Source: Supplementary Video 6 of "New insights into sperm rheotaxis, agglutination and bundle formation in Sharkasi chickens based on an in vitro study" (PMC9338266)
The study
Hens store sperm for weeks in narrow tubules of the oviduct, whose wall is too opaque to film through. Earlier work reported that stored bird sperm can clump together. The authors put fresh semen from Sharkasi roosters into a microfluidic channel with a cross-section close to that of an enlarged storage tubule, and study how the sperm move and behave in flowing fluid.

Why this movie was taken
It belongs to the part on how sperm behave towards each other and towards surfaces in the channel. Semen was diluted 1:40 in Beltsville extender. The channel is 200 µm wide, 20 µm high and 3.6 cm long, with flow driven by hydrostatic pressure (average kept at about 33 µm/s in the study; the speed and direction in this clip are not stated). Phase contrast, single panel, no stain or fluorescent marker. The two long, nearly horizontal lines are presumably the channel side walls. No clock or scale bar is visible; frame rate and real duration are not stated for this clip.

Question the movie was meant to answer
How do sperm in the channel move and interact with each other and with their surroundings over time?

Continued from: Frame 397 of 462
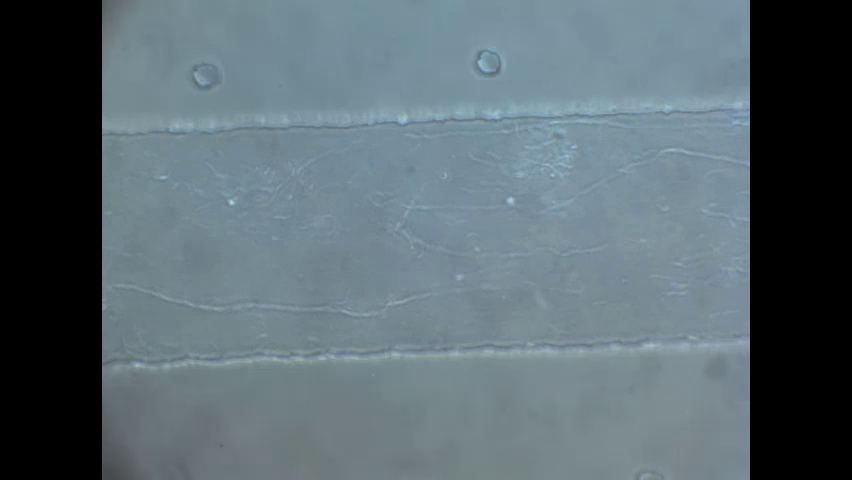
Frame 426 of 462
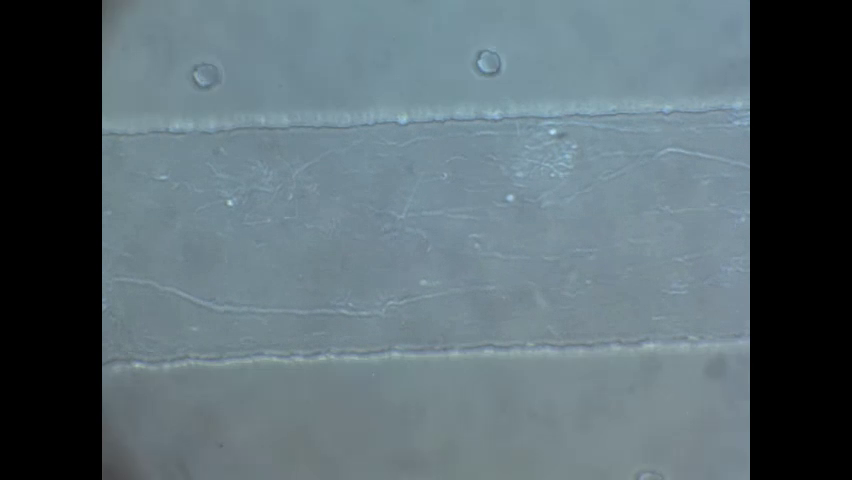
The central lane is coming apart, which again argues for loose, reversible association between sperm. Its strand thins behind the Y, then a gap opens midway, leaving short frayed pieces at the Y and a rear stretch of roughly 90-100 µm, about one sperm length. The opposite-wall lane stays sharp throughout, so this is not a general image fade, though local defocus could contribute. The detached trail segment loses its link to the round particle, splits into two strands and draws its rear forward about 20 µm, while its front stays against the oblique strand, probably held by contact there.

By the opposite wall, sperm lie closer in line: the lane smooths while its kink barely moves. Between it and the wall, the probable single sperm covers about 60 µm. The drifting bright body continues steadily for about 30 µm, still fitting weak flow.

The wall spot regains its brightness almost at once in the same place, so its dimming was a flicker and not a loss of the cell. It then slides about 10 µm past the dark mark, which stays put and is therefore a separate object. Patch and round particle stay fixed.

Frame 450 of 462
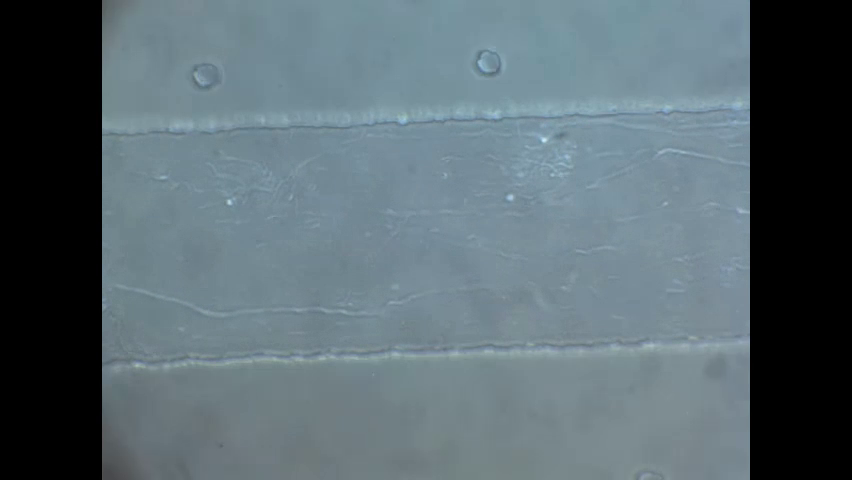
The sperm lanes go on loosening and creeping forward. By the opposite wall the front bend advances about 10 µm and the stretch ahead of it straightens, while the kink at the rear stays where it has been, as expected when overlapping sperm slide rather than drift as a block. The lane's leading end already lies at the edge of view, so its advance can no longer be judged. Near the patch, the rear bundle's bend gains about 7 µm. The Y goes: its oblique strand disappears and the detached segment there thins. That loss is abrupt, so an encoding change may contribute, and the contact is not proven broken.

A faint strand again reaches forward from the central lane's rear stretch, making the earlier gap less certain. Behind it, a wavy piece of about 35 µm becomes distinct, perhaps part of a beating flagellum. Many faint links weaken together only at the end, so I do not read them as separations.

The drifting body continues steadily for about 25 µm, still fitting weak flow, while the probable single sperm near the opposite wall slows to about 12 µm. The bright spot shifts about 10 µm along the patch edge, faster late, while the patch and round particle stay fixed, consistent with adhesion.

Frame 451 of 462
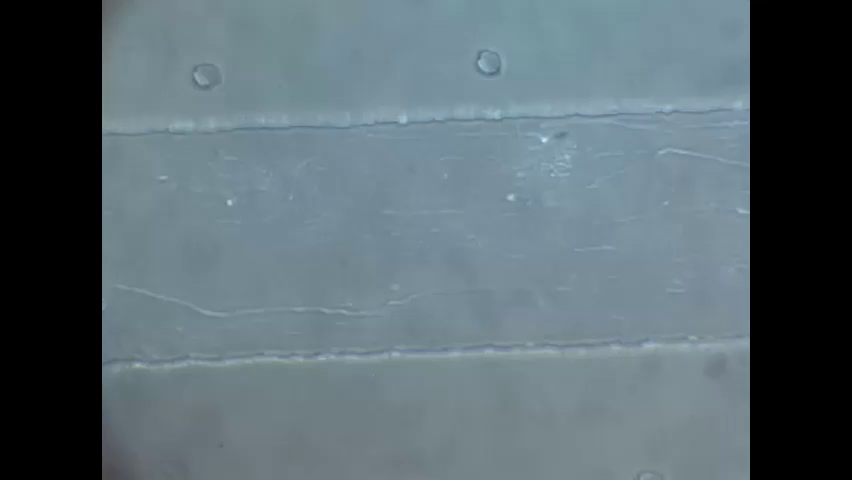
The sperm groups did not visibly reorganise over this single-frame step. The opposite-wall lane keeps its leading end, bends and curvature, the rear bundle near the patch keeps its bend, and the bright bodies hold their places. Any sliding or drift is therefore too slow to resolve between neighbouring frames.

Well ahead of the patch, a tangle of faint, wavy strands nearly vanishes, while faint links elsewhere and part of the adherent patch weaken at the same moment. Separate sperm would hardly disperse or leave focus together, so this again looks like the earlier encoding change. The tangle may still have been a loose gathering of sperm, but its loss is not evidence that they separated.

The wavy piece of about 35 µm also now looks almost straight, so its waviness, which I suggested might be a beating flagellum, is weak evidence for beating.

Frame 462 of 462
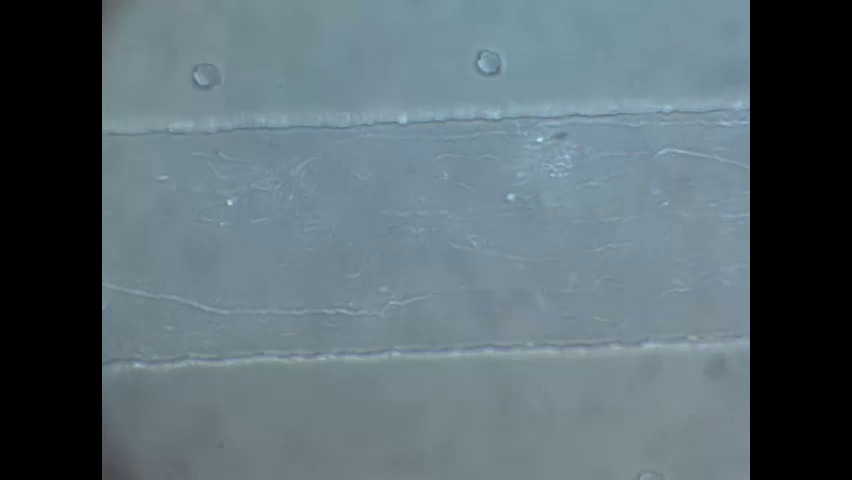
The sperm lanes change little in this last stretch. The opposite-wall lane keeps its bend and its rear kink, and the following strand stays joined to the kink in a narrow V, consistent with staggered sperm lying together, though depth could mimic contact. Its leading end runs out at the edge of view, so any further advance there cannot be measured.

The tangle well ahead of the patch gradually reappears in the same place, so its near-disappearance was an encoding effect, and a loose gathering of wavy, crossing sperm probably stayed there throughout. The short wavy piece also bends again, so I discounted its waviness too strongly; a beating flagellum remains possible.

The drifting body above the lane advances about 10 µm at about its earlier pace, still fitting weak flow, and the probable single sperm between lane and wall moves about as far the same way. The bright spot shifts about 4 µm along the patch, while patch and round particle stay fixed. The clip thus ends with adherent sperm, loosely associated and slowly sliding lanes, and single bodies moving past both in one direction; how much is swimming and how much flow remains unresolved.

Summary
Fowl sperm propel themselves by bending long flagella. In this channel the cells fall into three states: adhering to surfaces, sliding in loose, staggered lanes, and travelling singly. The tangled patch stays in place from frame 1 to 462, consistent with adhesion. The round particle beside it creeps only about 15 µm in all.

The lanes remodel throughout. By frame 150, the trail beside the patch spans nearly 300 µm, about three sperm lengths. It breaks at 235 and almost reconnects at 397. The central lane meets this trail in a Y (173-397), then loosens from 426. The opposite-wall lane reaches about 365 µm by 326 and the edge of view by about 397.

Single bodies cross the field, all in the direction in which the lanes advance. One leaves the trail by 121 and covers nearly 300 µm by about 225; another drifts about 300 µm (215-462) and crosses the central lane without joining (301-362). A third, near the opposite wall, nearly stops at 150-203, then moves on. Most run at 0.7-1.7 µm per frame, far faster than the lanes. Abrupt fading at 151, 301 and 451 is encoding. Real time is unknown.

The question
The movie answers partly. Sperm associate side by side and in staggered rows, forming lanes longer than one cell that lengthen, fray, split and rejoin (121-150, 235, 326, 397, 426). Others probably stay attached to surfaces. Single cells pass close to lanes without being captured, so nearness alone does not make sperm join. The lanes look like reversible assemblies that advance mainly by internal sliding, though depth and focus make individual contacts uncertain. Stored chicken sperm have been reported to agglutinate head to head, and quail sperm in bundles, by an unknown mechanism (PMC4664960); what binds cells here is also not shown. Nor does the movie show whether sperm swim with or against the flow, because flow direction is not stated and beats are rarely resolved.

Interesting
1. *Sperm may follow a shared path.* The opposite-wall lane keeps its rear kink within about 25 µm (150, 235, 397, 462), while a separate crest nearer its front moves forward and the leading end runs off the field. Followers may trace the cells ahead, or the kink may be pinned to a surface. Fairly sure of the pattern, unsure of the cause. Test: sparsely label sperm and track heads through the kink.

2. *A second tangle may be growing.* Crossing strands beside a stationary bright particle ahead of the patch are already visible by frames 14-32. The area of bright strands there rises by about 30% by 445, against roughly 10% in the patch, and encoding alters fine detail, so growth is weakly supported. Low confidence. Test: film longer, then compare passivated and untreated channels.

3. *Lanes and single bodies share one direction.* Of 68 displaced tracks, 66 go one way and the other two barely move. If the clip plays in real time at 30 frames per second, the drifting body would move at about 36 µm/s, close to the study's mean flow, so drift is plausible. Yet some bodies trail a tail, pause and speed up, as swimming or intermittently sticking sperm would. Unresolved. Test: add tracer beads, reverse or stop flow, and include immotile sperm.

